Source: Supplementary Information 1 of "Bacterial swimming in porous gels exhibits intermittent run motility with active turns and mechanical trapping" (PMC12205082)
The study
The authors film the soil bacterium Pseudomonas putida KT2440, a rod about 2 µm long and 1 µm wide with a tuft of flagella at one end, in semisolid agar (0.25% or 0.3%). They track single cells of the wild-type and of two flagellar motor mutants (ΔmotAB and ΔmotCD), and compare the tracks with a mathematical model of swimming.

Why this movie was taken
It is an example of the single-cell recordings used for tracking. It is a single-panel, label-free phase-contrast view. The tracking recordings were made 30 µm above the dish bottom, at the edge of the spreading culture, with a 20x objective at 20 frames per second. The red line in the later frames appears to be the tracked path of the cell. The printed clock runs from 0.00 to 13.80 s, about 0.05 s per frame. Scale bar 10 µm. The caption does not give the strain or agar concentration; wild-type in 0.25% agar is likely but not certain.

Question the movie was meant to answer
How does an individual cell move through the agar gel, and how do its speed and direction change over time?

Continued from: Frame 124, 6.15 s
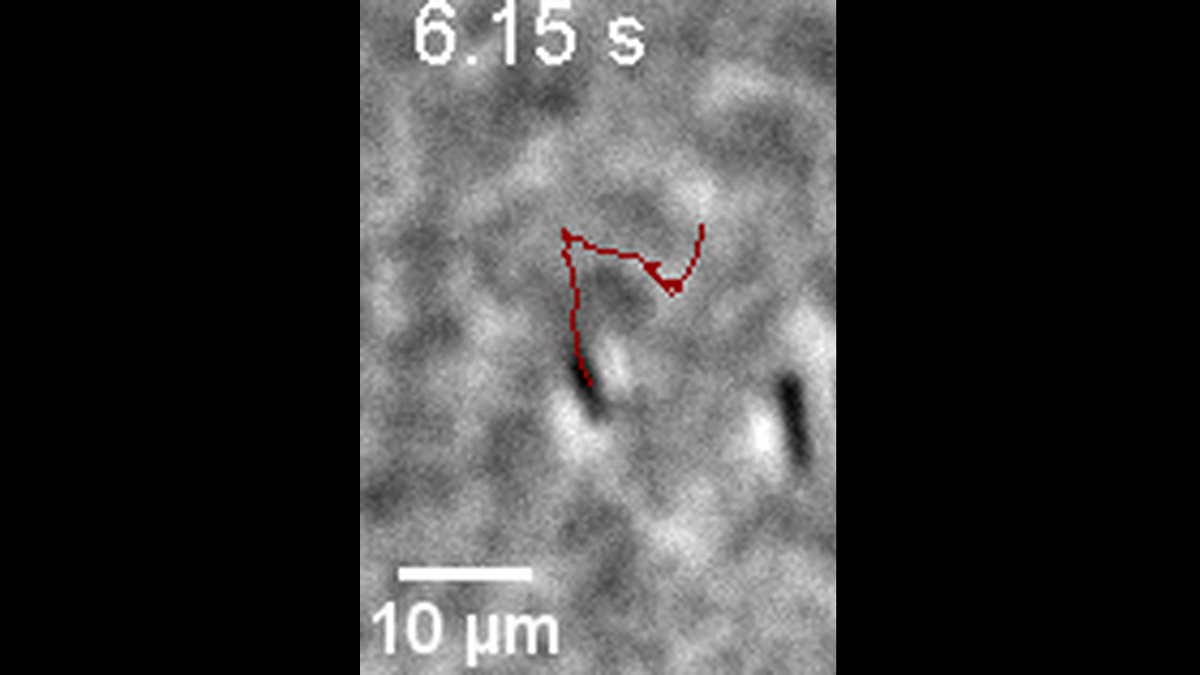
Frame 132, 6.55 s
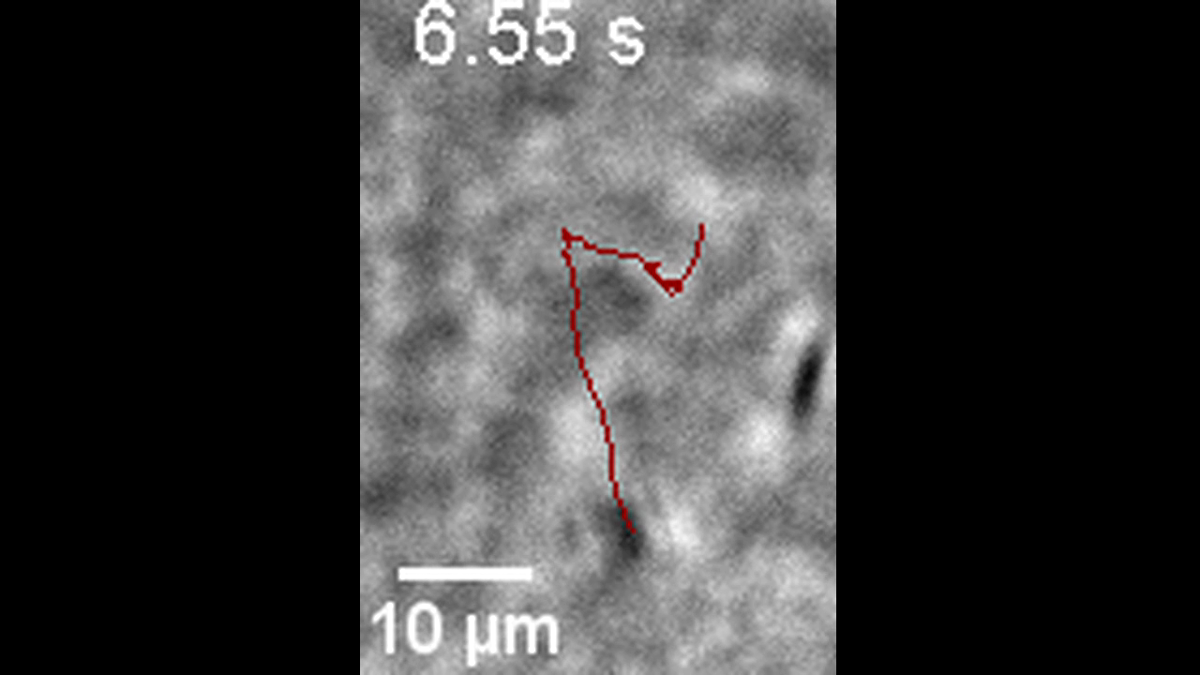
The tracked cell keeps swimming on the same leg with the same end leading, adding about 11–12 µm in 0.40 s. With the part before 6.15 s, this leg now exceeds 20 µm, several times longer than any earlier one, so the gel here probably offers a nearly continuous channel. The cell nearly halts between 6.20 and 6.25 s, then swims on in the same direction at roughly 30–45 µm/s, with slight bends and no reversal. Glancing contact with the mesh could explain the brief check, though a momentary loss of flagellar thrust is possible. Its outline fades after 6.25 s and is broad and blurred by 6.50 s, so it is also moving in depth, and the projected speed may understate the true one.

The neighbour backs out of its stall. It stays put until 6.40 s, pivots about 10° by 6.50 s, then darts nearly 3 µm lengthwise by 6.55 s, turning further. It now moves back the way it came, with its former tail leading and no end-for-end turn, so a motor reversal is the likeliest cause.

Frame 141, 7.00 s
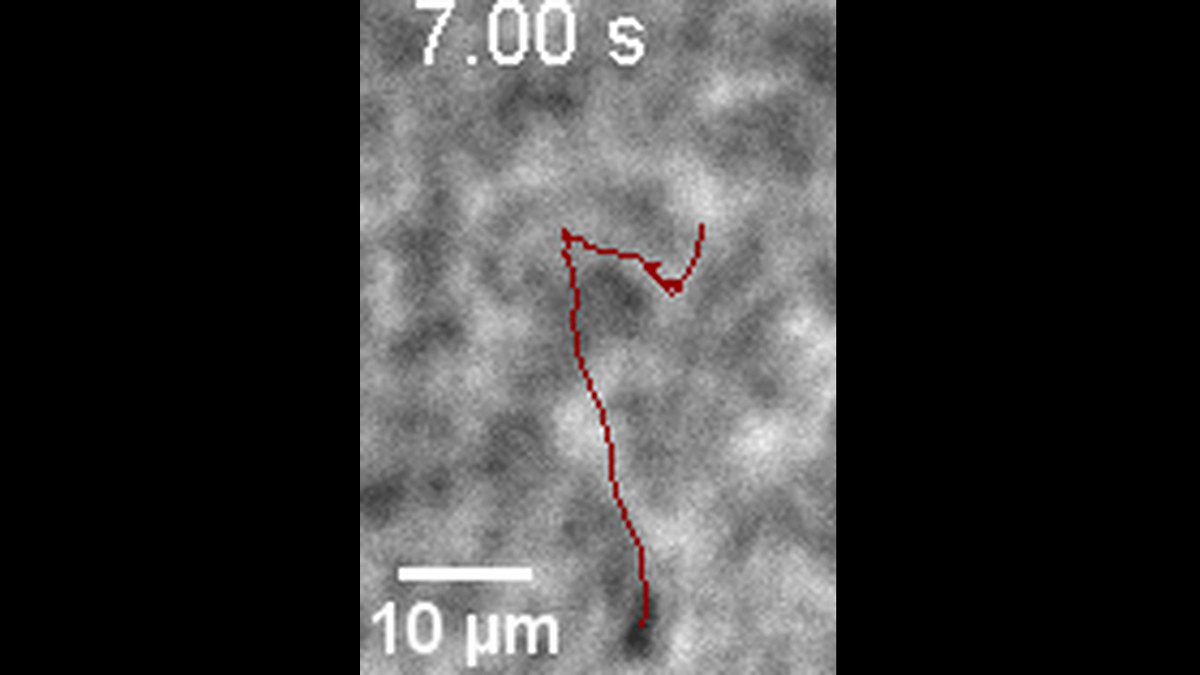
The tracked cell's long run is interrupted by a short stop, after which it carries on the same way, so this pause was probably ended without a motor reversal. It covers about 4 µm by 6.70 s, at roughly 30 µm/s and then slowing, while its path bends by roughly 25–30°. It stays put until 6.90 s, then advances nearly 3 µm by 7.00 s, near 30 µm/s.

A bend followed by a stall suggests that the front met gel and was deflected before finding a way past, though a brief loss of thrust is possible. The cell's blurred outline hardly changes during the stop, which argues against it swimming up or down unseen. At 7.00 s it looks more compact, so tilt or depth has probably changed as it got free.

The neighbour continues its retreat, sliding lengthwise by 2–3 µm by 6.60 s, at 40 µm/s or more, so thrust in its long body was not permanently weak. Its trailing end lingers at the edge until 6.85 s and is gone by 7.00 s.

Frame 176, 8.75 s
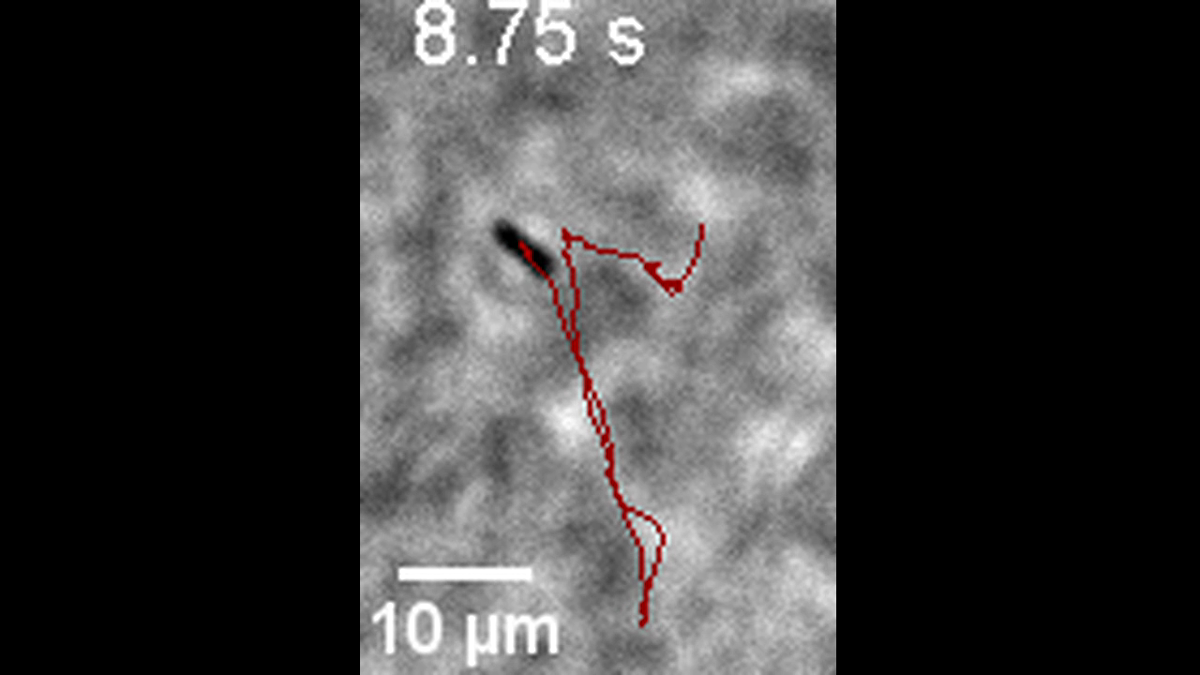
The tracked cell reverses soon after 7.00 s and swims nearly all the way back, the clearest reversal so far. By 7.30 s it is already about 8 µm along its return, so the turnaround took little time. A motor reversal, letting the old tail lead, is much likelier than a U-turn in such tight space, although the switch itself is not resolved.

The return averages about 25–30 µm/s to 7.30 s, slackens briefly near 7.50 s, then reaches about 50 µm/s until 7.85 s, the fastest sustained swimming so far. The cell first strays up to 2 µm from its outward path, rejoins it around a sharp bend, and follows it for over 10 µm. It is faint at 7.30 s and sharp by 7.90 s, the opposite of its outward fading, as expected if it returns in depth through the same channel.

Near the start of the long run it veers onto a fresh branch and stalls, about 3 µm from where that run began; reversing has cancelled most of its progress. From 7.90 to 8.75 s its centre shifts less than 1 µm, so the gel is probably holding it again. Its heading is steady until 8.55 s, then jumps by about 20° within 0.1 s; that is faster than passive rotation would allow, so the flagella are probably still levering the body.

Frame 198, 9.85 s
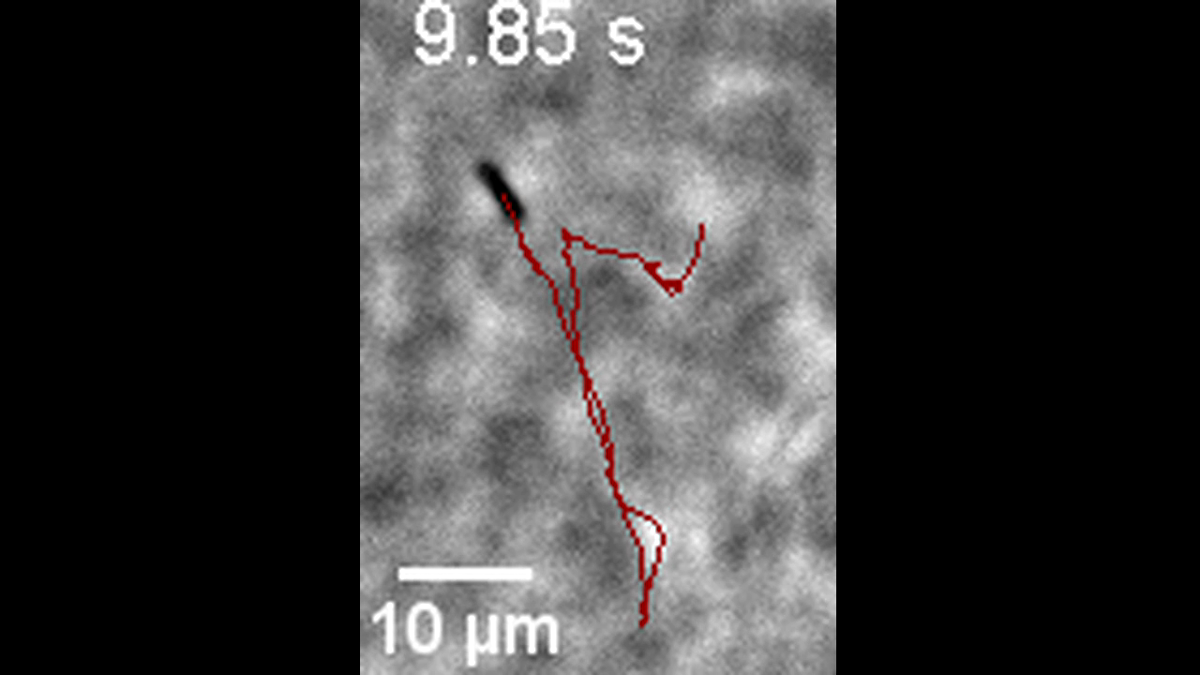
The tracked cell gets free by backing off slightly, turning, and then swimming forward past the spot that held it. The rod swings back about 20° near 8.90–8.95 s and some 15–20° more by 9.15 s, while its centre slips roughly 1.5 µm toward its rear between 9.00 and 9.15 s. It holds this heading to 9.65 s, then runs about 6–7 µm between 9.70 and 9.85 s, averaging near 45 µm/s, and ends a stall of about 1.8 s.

The same end leads as on arrival, so this exit needs no lasting motor reversal. The new path passes about 1 µm to one side of where the front tip had been wedged, which suggests that the realignment found an opening beside the obstacle. The slip back, at about 10 µm/s, is slower than the runs but too fast to be passive drift of the cell. It could be a brief reversal working against the gel, or recoil of the stretched mesh as thrust dropped. The cell stays sharp and dark, so it is probably moving within the focal plane.

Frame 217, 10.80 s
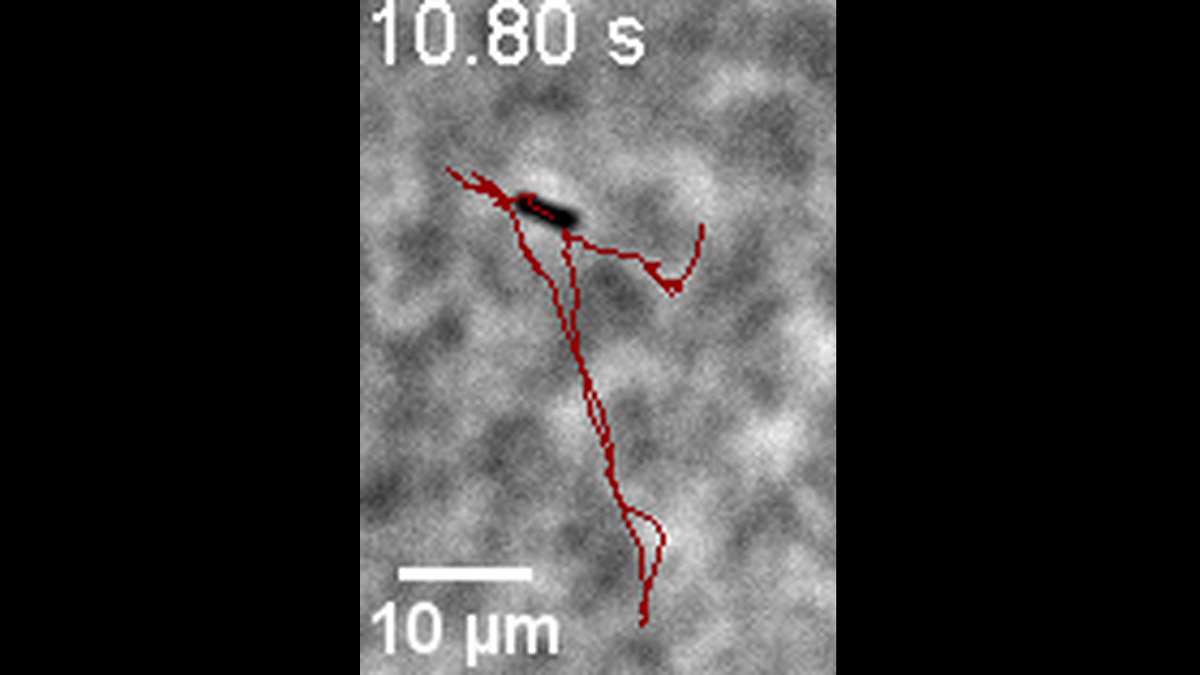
The tracked cell swims into another confined spot, shuttles back and forth there, and backs out on a new line. Its forward run carries on for only about 3 µm, near 30 µm/s, and by 10.00 s the body has swung roughly 55°, probably deflected by gel. It pushes about 2 µm further by 10.10 s, backs up about 4 µm by 10.20 s, swims forward about 3 µm by 10.30 s and backs up about 4 µm again by 10.45 s. The rod swings through 20–40° but never turns end for end. Strokes reaching 30–55 µm/s in both directions are full swimming, so repeated quick motor reversals are likelier than elastic recoil of the mesh.

The cell then leaves with its old tail leading, covering about 5 µm between 10.50 and 10.80 s. It goes in three spurts of 1–2 µm, each followed by a near-stop of about 0.05 s, as if the mesh repeatedly checked it. Such persistent backward travel again points to a motor reversal. Unlike the earlier long stalls, this trap costs only about half a second. The exit does not retrace the entry: it brings the front within about 1 µm of the place where the cell was lodged until 5.85 s.

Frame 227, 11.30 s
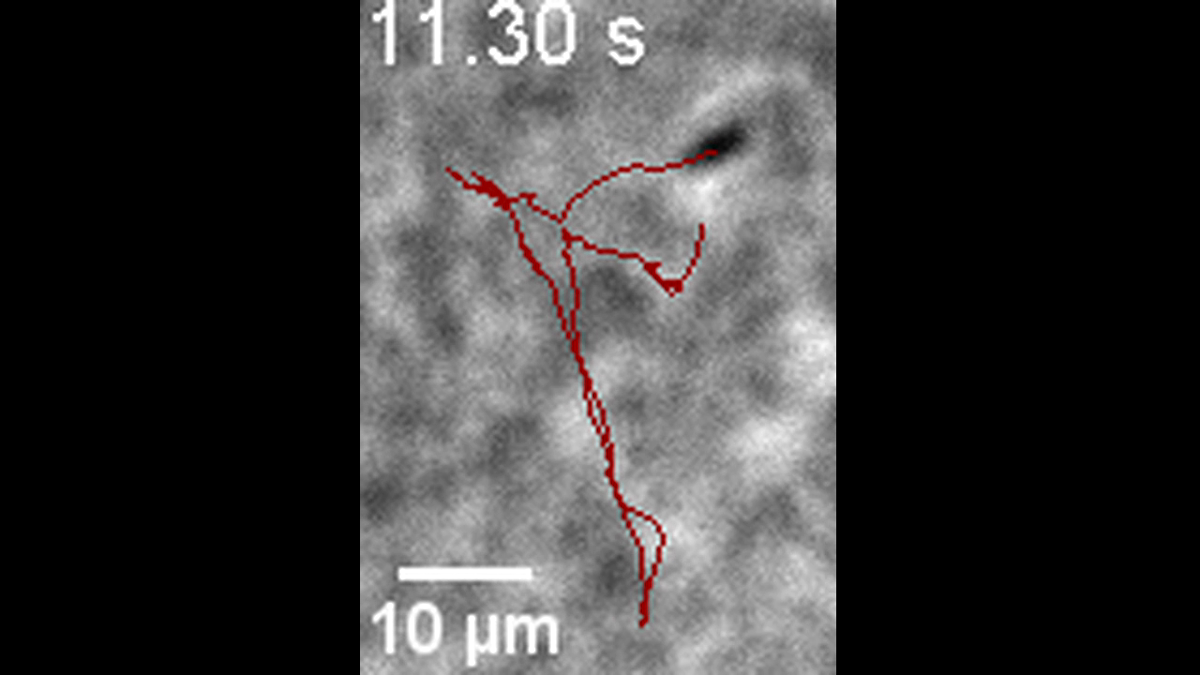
The cell meets another obstruction almost at once, but pivots and swims off along a fresh path, without an evident reversal. Between 10.80 and 10.90 s the rod swings about 40° while its centre moves less than 1 µm, and it has turned about 20° more by 10.95 s. That is too fast for passive rotation, so flagellar thrust against the gel probably levers it round. This is close to where it was lodged for about 1.9 s until 5.85 s; the same region now costs about 0.1 s, which suggests that trapping depends on angle of entry or depth as well as on the gel.

The old tail still leads as the cell covers about 13 µm by 11.30 s, averaging near 35 µm/s and slowing only briefly around 11.10 s. Its heading bends gradually one way, then back the other. Curved pore walls probably guide it, though flagella could steer it too. The faint, tapered front at 11.20 s and broader outline at 11.30 s suggest that it is also tilting or changing depth.

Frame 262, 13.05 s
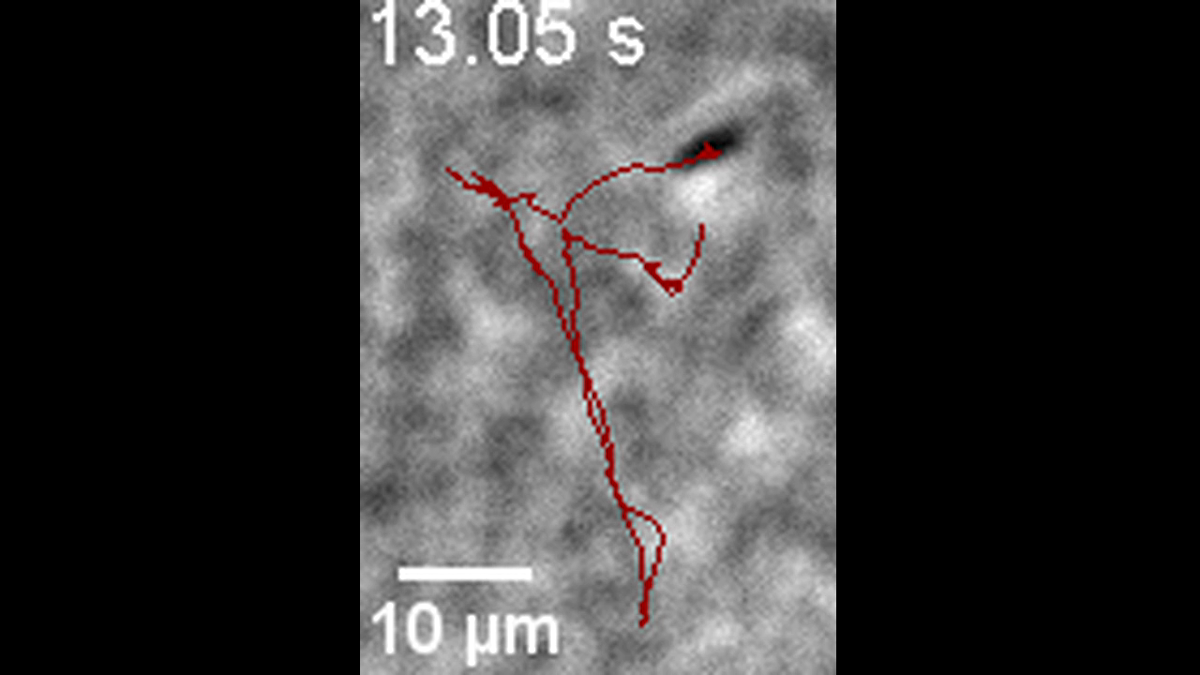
The cell is trapped again. The fast run that reached this spot by 11.30 s ends here, and the cell stays put for the whole 1.75 s, about as long as its earlier long stalls. The track adds only a small knot about 1 µm across, part of it already there by 11.60 s, and the centre ends roughly 0.5 µm back toward the way it came.

The body is held but not wholly still. It swings by about 30° and back between 11.30 and 11.50 s, and by about 20° and back near 11.75 s and 12.60 s, each time returning to nearly the same heading within 0.1–0.2 s; between these bouts it hardly turns. Swings so fast exceed passive rotation, so the flagella are probably still working at times, rocking the rod in a pore that guides it back to one alignment. In trapped *P. aeruginosa* in soft agar, the filament swings between neighbouring pores while the body stays confined [PMC13188907], and something similar may happen here. The outline stays dark and similar in shape, so the cell is not swimming unseen in depth. In the quiet stretches, motors pushing against an obstacle and motors that have paused would look alike.

After 13 s and more than 100 µm of swimming, the cell lies only about 6 µm from where its track began. Its swimming speed is high, but traps and backtracking have limited its net spread.

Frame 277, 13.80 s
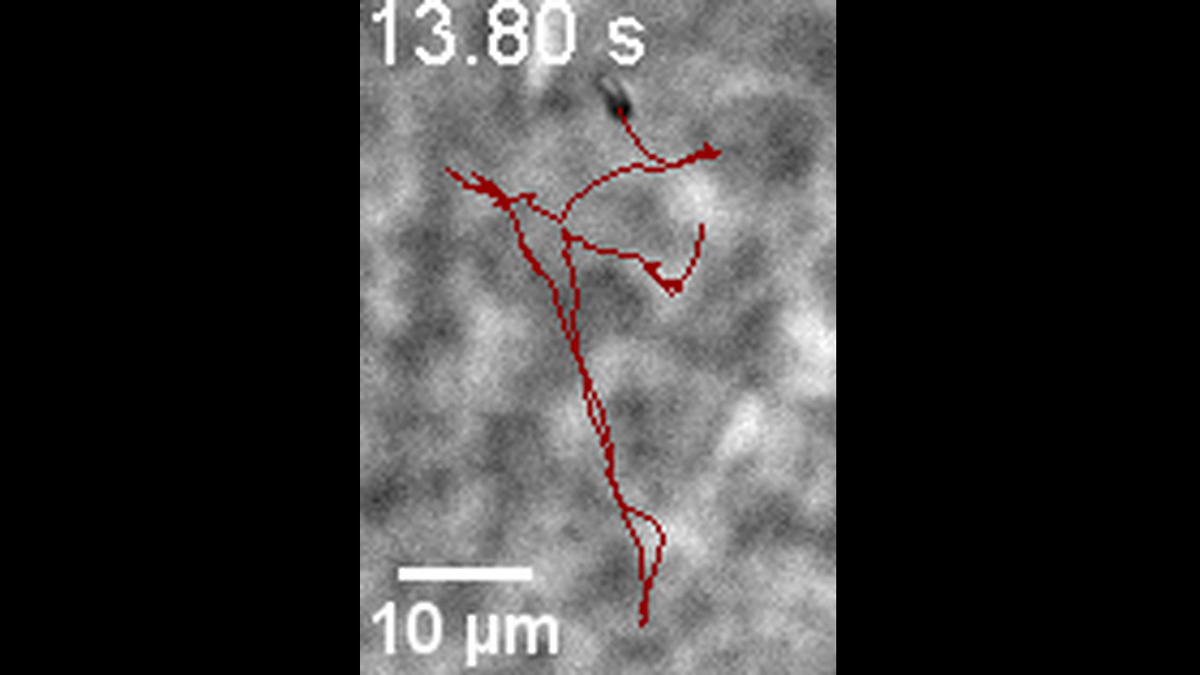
The cell frees itself from its longest stall, about 2.1 s, by backing out and then turning onto a new branch. It stays wedged with its heading unchanged until at least 13.40 s. By 13.55 s it has moved about 3.5 µm back along its entry path, with the former tail leading and no end-for-end turn, so a motor reversal is the likeliest cause. Its average of 25 µm/s or more makes elastic recoil of the gel an unlikely sole cause.

The body then swings roughly 65–70° by 13.70 s while still advancing at about 25–30 µm/s, probably steered by the mesh, though the flagella could contribute. By 13.80 s the rod is foreshortened and its leading end is fading, so it is probably tilting out of the focal plane, and the slower projected advance need not mean weaker thrust.

The recording ends with the cell only about 11 µm from its start. In this one cell, reversals and pivots both precede escapes, but the internal motor switches remain unseen.

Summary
A *Pseudomonas putida* cell crosses the gel in fast, flagella-driven runs broken by trapping in the mesh, and it escapes by backing out or pivoting. It first stalls at a corner for about 1.7 s and leaves by 3.00 s, probably by reversing. It then pivots and swims on (3.20–3.65 s). A second trap holds it from about 3.80 to 5.70 s. After backing off, it runs some 30 µm (5.90–7.00 s) with two brief checks, then reverses and follows much of that path back by 7.90 s. A third stall lasts until 9.70 s and ends with a slight retreat, a turn and forward swimming. In a confined spot it shuttles back and forth at full swimming speed (10.00–10.50 s), leaves tail-first by 10.80 s, pivots and runs again. A fourth stall, with bouts of rocking, lasts from 11.30 s to at least 13.40 s, and the cell backs out onto a new branch. A longer neighbour also alternates stalls, pivots and runs, and backs out of its last stall before leaving view by 7.00 s. The path totals roughly 130–140 µm, yet ends about 11 µm from its start.

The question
The movie answers this partly: clearly for this cell's motion, less so for its causes. Speed switches between runs of roughly 15–50 µm/s and near-standstill; four long stalls, of about 1.7–2.1 s each, fill over half the recording. Direction bends gently during runs and changes sharply around stalls. The best evidence is the corner (1.05–3.00 s), the pivot and exit (3.20–3.65 s), the long run and return (5.90–7.90 s), the shuttling (10.00–10.50 s), and the final stall and exit (11.30–13.80 s). Flagella, motor switching and pores are not visible, so reversals and trapping are inferred. Other work on this species separates brief, motor-driven stops and reversals, about 0.3 s in liquid, from longer arrests by the gel [PMC13507469]; the long stalls here fit the second kind. One projected track of uncertain strain cannot give typical statistics or compare mutants.

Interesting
1. The four long stalls last similar times. An internal reversal clock, rather than pore geometry, might set the wait. Other work points both ways: pauses of *P. aeruginosa* in agar hardly depend on gel density [PMC13188907], whereas *E. coli* trapping times are broadly spread, as expected if pore geometry sets them [PMC6502825]. Confidence is low: there are only four, the third ended without a lasting reversal, and this cell can reverse within about 0.1–0.2 s when shuttling. Comparing stall lengths with reversal intervals in liquid, and in mutants with altered switching, would test this.

2. The cell swings 40–70° within 0.1–0.2 s while nearly in place (3.20–3.40, 10.80–10.90 s), the long neighbour swings about 40° within 0.05 s (by 4.65 s), and the cell rocks by 20–30° during its last long stall. Flagella may lever the body against the mesh, giving a route out without reversal. I am fairly confident that the turns are active, less so about leverage. Fluorescently stained flagella, with paralysed cells as a control, would show whether the tuft pushes, pulls or wraps.

3. The cell reuses one channel (7.00–7.90 s), yet a region that held it for 1.9 s later costs about 0.1 s. Trapping may depend on entry angle or depth. Confidence is moderate, since the view is projected. Three-dimensional tracking in a labelled gel would test it.

